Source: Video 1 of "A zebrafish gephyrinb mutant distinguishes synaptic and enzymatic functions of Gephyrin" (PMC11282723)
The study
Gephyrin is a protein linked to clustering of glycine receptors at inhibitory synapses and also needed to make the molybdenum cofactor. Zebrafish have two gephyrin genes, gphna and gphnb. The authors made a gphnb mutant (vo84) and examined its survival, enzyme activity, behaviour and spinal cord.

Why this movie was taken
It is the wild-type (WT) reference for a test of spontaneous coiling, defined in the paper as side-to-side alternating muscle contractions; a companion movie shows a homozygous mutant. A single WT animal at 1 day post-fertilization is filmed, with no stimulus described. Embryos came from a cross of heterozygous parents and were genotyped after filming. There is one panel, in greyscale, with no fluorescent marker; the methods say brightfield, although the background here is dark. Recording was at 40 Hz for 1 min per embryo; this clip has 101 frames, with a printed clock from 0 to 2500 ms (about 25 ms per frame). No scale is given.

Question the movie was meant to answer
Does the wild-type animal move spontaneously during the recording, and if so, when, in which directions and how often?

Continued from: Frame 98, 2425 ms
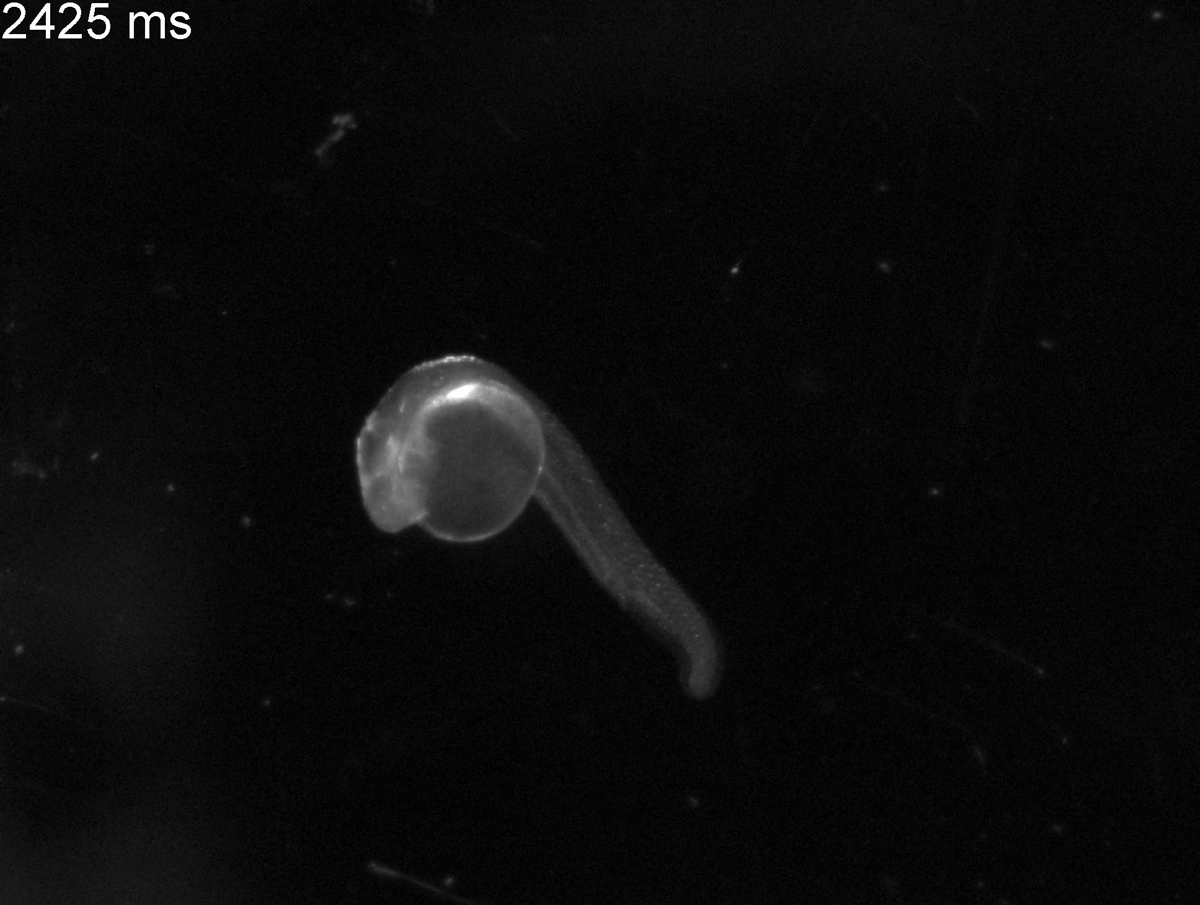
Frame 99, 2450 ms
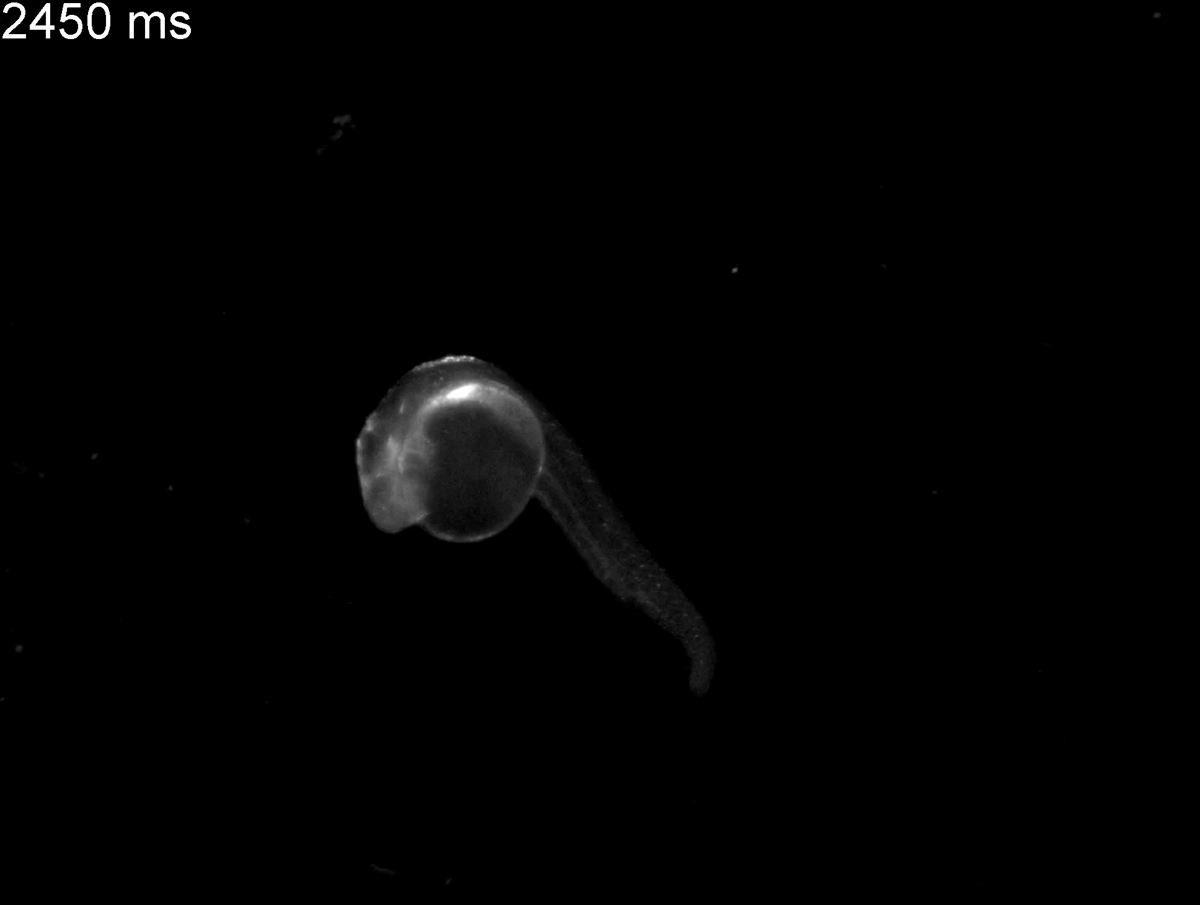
The embryo stays at rest: head, yolk and trunk keep the same positions over this 25 ms step, and the tail keeps its gentle curve toward the yolk's side. The tail end looks slightly thinner and shorter only because the whole scene, debris included, has dimmed, so this is neither muscle shortening nor renewed bending.

The motor neurons are probably still quiet between depolarizations. During the first coil, one step of this length moved the tail visibly, so a comparable burst already under way should show here, though its first weak onset might not. Any remaining creep is too slow to see over one step, which agrees with recoil being almost finished. The count stays at one coil, and with only about 50 ms of the clip left, alternation is still untested.

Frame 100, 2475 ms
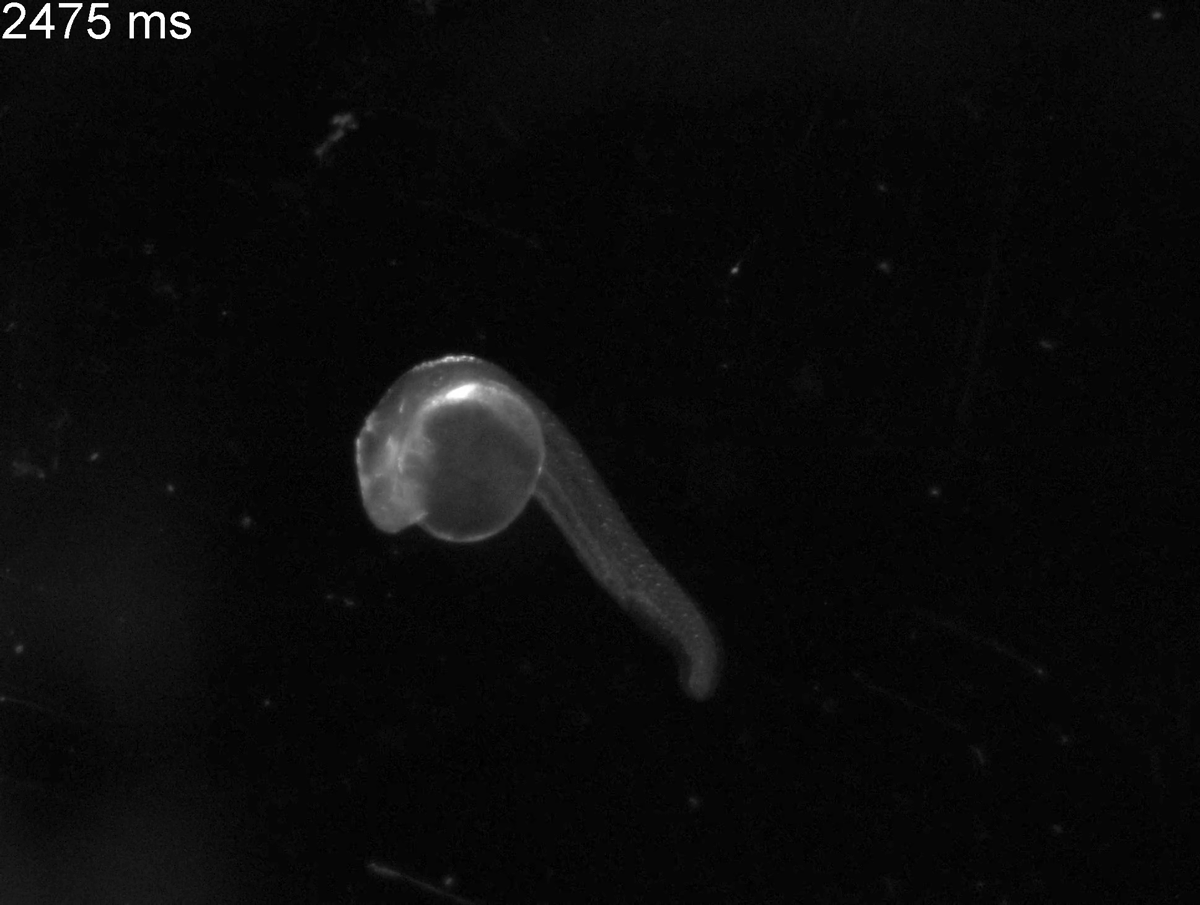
The embryo is still at rest, with no second coil starting: head, yolk and trunk hold their outlines through this 25 ms step. The tail end looks fuller only because the whole scene has brightened, which confirms that its earlier thinning was not muscle shortening. The faint margin now visible around the tail is probably the thin fin fold, which scatters little light.

The body's orientation is also easier to read. The strip along the yolk side of the trunk is probably the yolk extension, ending at a small step near the future vent. If so, the flank faces us and the tail tip curves ventrally. A left or right coil would instead carry it mainly toward or away from the viewer, so this supports resting posture over a weak opposite bend.

The motor neurons are probably still quiet between depolarizations. The count stays at one coil, and alternation is untested.

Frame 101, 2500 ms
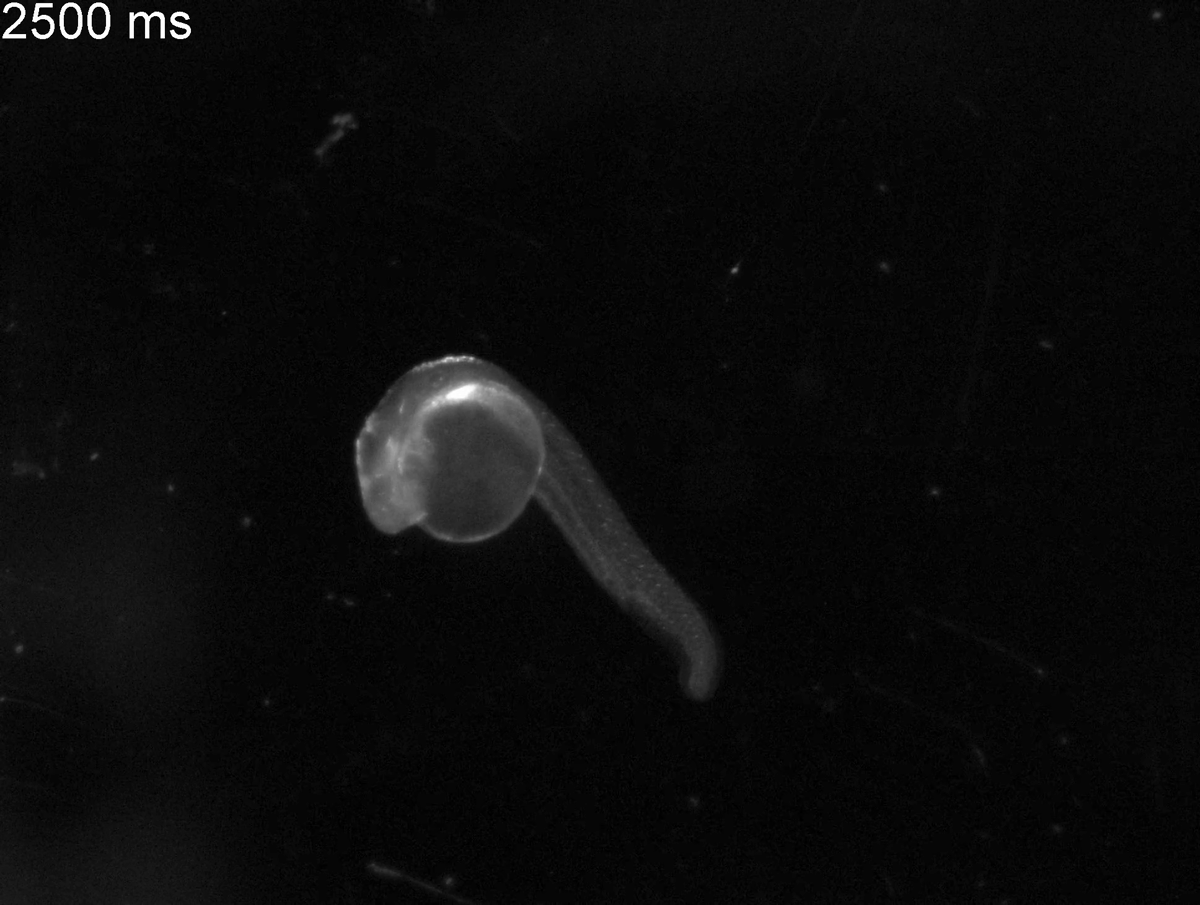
The embryo ends the clip at rest: head, yolk, trunk and tail tip hold their positions through this last 25 ms step, and the tail keeps its gentle ventral curve. No second contraction is under way, so the motor neurons are probably still quiet between depolarizations, although a weak onset could go unseen.

Over 2.5 s, the wild-type spinal circuit and muscle produced one strong coil with no stimulus described. It began between about 100 and 125 ms, wrapped the tail around the yolk by about 350 ms, then loosened slowly from about 525 ms, with most unbending done by about 1450 ms and a fading creep afterward. One-sided motor drive followed by passive recoil probably explains this fast closing and slow opening. The body did not return to its first flank but turned onto the other.

The visible bend went one way only, probably toward the flank that faced away at the start and faces us now: the animal's left, if the image is not mirrored. At this age embryos make both single coils and double coils, two in succession to opposite sides within about a second (PMC8492062). No second coil is seen here, so this was most likely a single coil. Neither alternation nor a reliable rate can be judged from it; both need the longer recording.

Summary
Coiling at this age, from other work, is driven by spontaneous pacemaker activity in electrically coupled spinal neurons (PMC8492062). One side's muscle contracts while crossing glycinergic neurons, whose receptors Gephyrin helps cluster, signal to the other side. Blocking glycine does not stop coiling but can add extra coils (PMC4179717, PMC8492062), so a coil by itself does not report this signal. This movie shows only the resulting movement.

The embryo rested with its tail free of the yolk, then began contracting at about 100–125 ms. Its trunk bent hard beside the yolk, carrying the tail tip to the head by 325 ms. It stayed tightly wrapped to about 500 ms and loosened from 525 ms, straightening from front to back. Most unbending was done by 1450 ms, and a fading creep followed until about 2400 ms, probably by passive recoil.

Followed head to tail, the axis circles the yolk in opposite senses at 0 and 2500 ms. The embryo therefore rolled, probably through a belly-side view at full wrap, and came to rest on its other flank.

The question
The movie answers the question partly. Yes, the wild-type embryo moves without any described stimulus. Rest at 0 ms, closing from about 125 to 350 ms, the tight wrap to 500 ms and reopening from 525 to 1450 ms show one clear coil. No second fast contraction appears by 2500 ms, so this was most likely a single coil rather than one of the double coils also made at this age (PMC8492062).

The direction can be inferred but not proved. At full wrap the yolk's edge lies in front of the head and trunk base, and late in recovery the folded tail end points toward us. Both place the bend on the flank that faced away at the start and faces us at the end, which is the animal's left if the image is not mirrored. I saw no opposite coil, but the tail was hidden from about 350 to 650 ms.

One event in 2.5 s gives no rate and no test of alternation; the full minute is needed. The companion mutant clip also shows one strong coil, starting at about 350 ms, so these two clips alone reveal no difference in coil number.

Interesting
1. The wild-type embryo turned from one flank to the other during the coil and its recovery, whereas the mutant embryo ended on the flank it started on. Coiling may reorient a free embryo through reaction of the heavy yolk and head. The turnover is clear; its mechanism is a guess, and one embryo of each kind says nothing about genotype. Filming from two angles, with embryos free or held by the yolk, would test this and confirm the bending side.

2. The trunk straightened front to back, and the tail tip at its fastest moved only about half as fast as in closing before slowing to a long creep. Anterior motor drive may end first, or drag may leave the tail trailing. I am fairly sure of the pattern, not the cause. Calcium imaging of muscle or motor neurons, and varying the medium's viscosity, would separate these.

3. The tail tip curved ventrally at rest before and after the turnover, and the mutant embryo's tip also curves toward the yolk side at rest. This suggests a built-in posture, perhaps unfinished axis straightening, and not residual coiling. In other work, embryos lacking the Reissner fiber develop a downward curl of the posterior body from 30 hours on (PMC6089837). I am moderately sure. Paralysing embryos and following the curve over the next hours would test whether it needs muscle activity and later disappears.

